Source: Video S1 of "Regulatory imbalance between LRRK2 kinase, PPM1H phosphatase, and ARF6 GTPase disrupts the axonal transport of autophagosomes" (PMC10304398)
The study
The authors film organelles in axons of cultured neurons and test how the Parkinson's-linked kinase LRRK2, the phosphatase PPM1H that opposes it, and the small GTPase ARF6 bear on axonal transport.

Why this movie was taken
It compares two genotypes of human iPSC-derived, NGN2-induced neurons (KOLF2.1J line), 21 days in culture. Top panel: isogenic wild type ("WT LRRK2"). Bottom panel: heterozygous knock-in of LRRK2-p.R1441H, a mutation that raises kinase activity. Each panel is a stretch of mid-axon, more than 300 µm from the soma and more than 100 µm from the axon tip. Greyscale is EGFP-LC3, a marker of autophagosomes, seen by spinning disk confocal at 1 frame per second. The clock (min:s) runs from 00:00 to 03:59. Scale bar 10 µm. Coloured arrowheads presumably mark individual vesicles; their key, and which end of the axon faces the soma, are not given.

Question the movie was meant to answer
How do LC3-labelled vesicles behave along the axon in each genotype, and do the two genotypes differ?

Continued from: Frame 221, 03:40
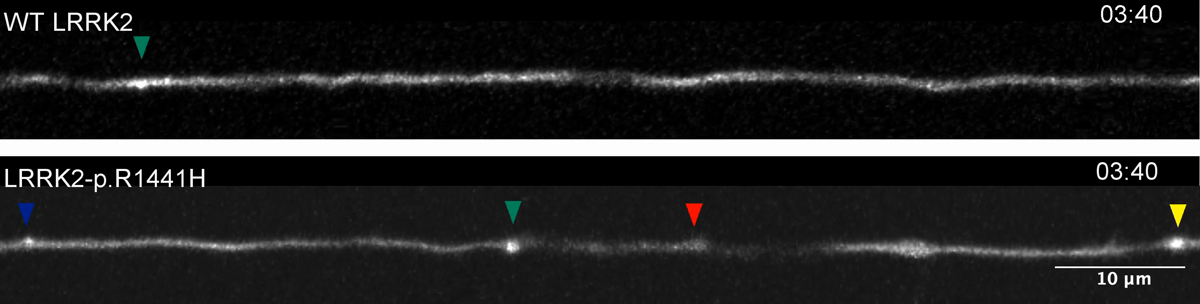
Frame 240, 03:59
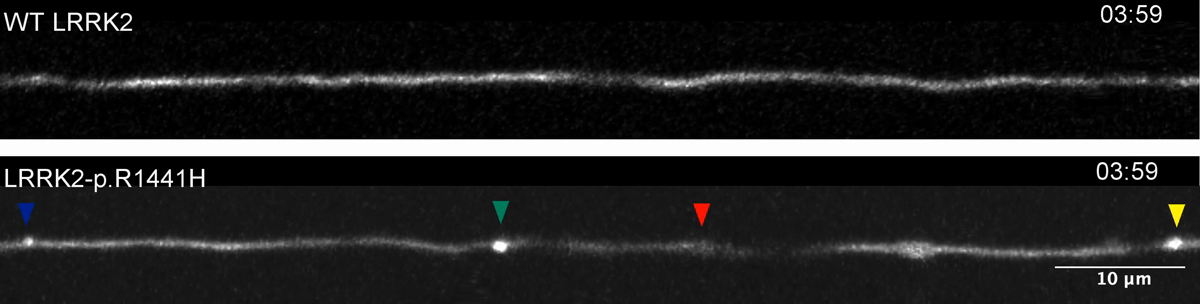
The wild-type autophagosome completes its passage after one last pause. It covers about 4 µm by 03:43, creeps only about half a micrometre by 03:46, then its motors re-engage: the faint LC3 punctum moves on about 4 µm to lie within some 2 µm of the edge at 03:49, and it is gone at 03:50. It has therefore very probably left, having crossed about 90 µm in about 45 s without a visible reversal, much like the first vesicle.

In the R1441H axon, the leading autophagosome's burst ends in another stall: it creeps about 1 µm by 03:46, then holds to the end. It regains roughly the LC3 intensity the runner had beside the varicosity, so it is probably the runner, although changing focus makes this uncertain. The trailing one appears to shift back and forth by under 1 µm, though its signal is very faint. The other two stay parked.

Overall, wild-type cargo crosses in long one-way runs, while mutant cargo lingers, reverses and only sometimes runs. This fits the model in which overactive LRRK2 recruits JIP4 through phosphorylated RABs and so activates kinesin against dynein (PMC12312394). However, neither motors nor ARF6 are visible here, and one axon per genotype cannot establish a difference.

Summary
Axons send autophagosomes along microtubules, in other neurons mostly toward the soma by dynein, and opposing kinesin must be restrained. Here the wild-type axon carries two LC3 vesicles the same way, each crossing some 90 µm at about 2 µm/s on average, with brief slowdowns and no visible reversal. One crosses between 00:33 and about 01:19. The other enters at about 03:05, pauses at 03:43 to 03:46, resumes, and is gone by 03:50.

The R1441H axon holds four vesicles that mostly linger. One enters at about 00:50 and parks; one stays near the edge throughout; a mid-axon one shuttles within 1 to 2 µm until about 03:06. The fourth comes in beside the edge vesicle at 00:52 to 00:55, parts from it by 01:27, runs about 17 µm between 02:08 and 02:23 with one pause, stalls beside a varicosity, then meets the mid-axon vesicle at about 03:10. The two travel together and split at 03:31 to 03:34. The leading one runs on and stalls; the trailing one reverses briefly and stops.

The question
The movie answers partly. It shows clearly how these vesicles behave: wild-type ones make long one-way runs (00:33 to 01:19, 03:05 to 03:49), while R1441H ones pause, reverse or stay put. From 00:55 to 03:59 two mutant vesicles gain almost no ground, and the runner gains only about 52 µm, roughly 0.3 µm/s, if it is the leading vesicle after the split, as its LC3 intensity suggests. These axons therefore differ in the direction expected if overactive LRRK2 unbalances the motors. A companion movie of PPM1H-knockout neurons shows a similar mix of lingering vesicles and occasional runs. Published work reports more pauses and reversals with hyperactive LRRK2, and a more severe defect with R1441H (PMC12312394). Two vesicles against four, in one axon each, cannot establish a genotype effect. Soma side, motors, JIP4, PPM1H and ARF6 are not shown, so mechanism remains inference.

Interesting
First, two mutant autophagosomes overlap from about 03:10, share some 9 µm of travel, then separate in opposite directions (03:34). They probably docked without fusing, which could hinder transport or maturation. I am moderately confident, because their overlap was unresolved. Two-colour LC3 and LAMP1 imaging, or photoconverting one vesicle, would test this.

Second, mutant vesicles twice reach about 2.5 µm/s, at 02:20 to 02:22 and around 03:38. Their motors may be intact but poorly coordinated, so pauses rather than speed would be the defect. I am fairly sure of the bursts, less of the cause. Pause-free speeds from many axons, with and without LRRK2 inhibition or JIP4 depletion, would separate these.

Third, the runner stalls beside a varicosity (02:29 to 02:45). The swelling might have sparse microtubules or crowded contents. My confidence is low, since the runner also pauses away from it (02:15 to 02:19, 02:56 to 03:04). Mapping pauses against varicosities in both genotypes, with labelled microtubules and electron microscopy, would test it.

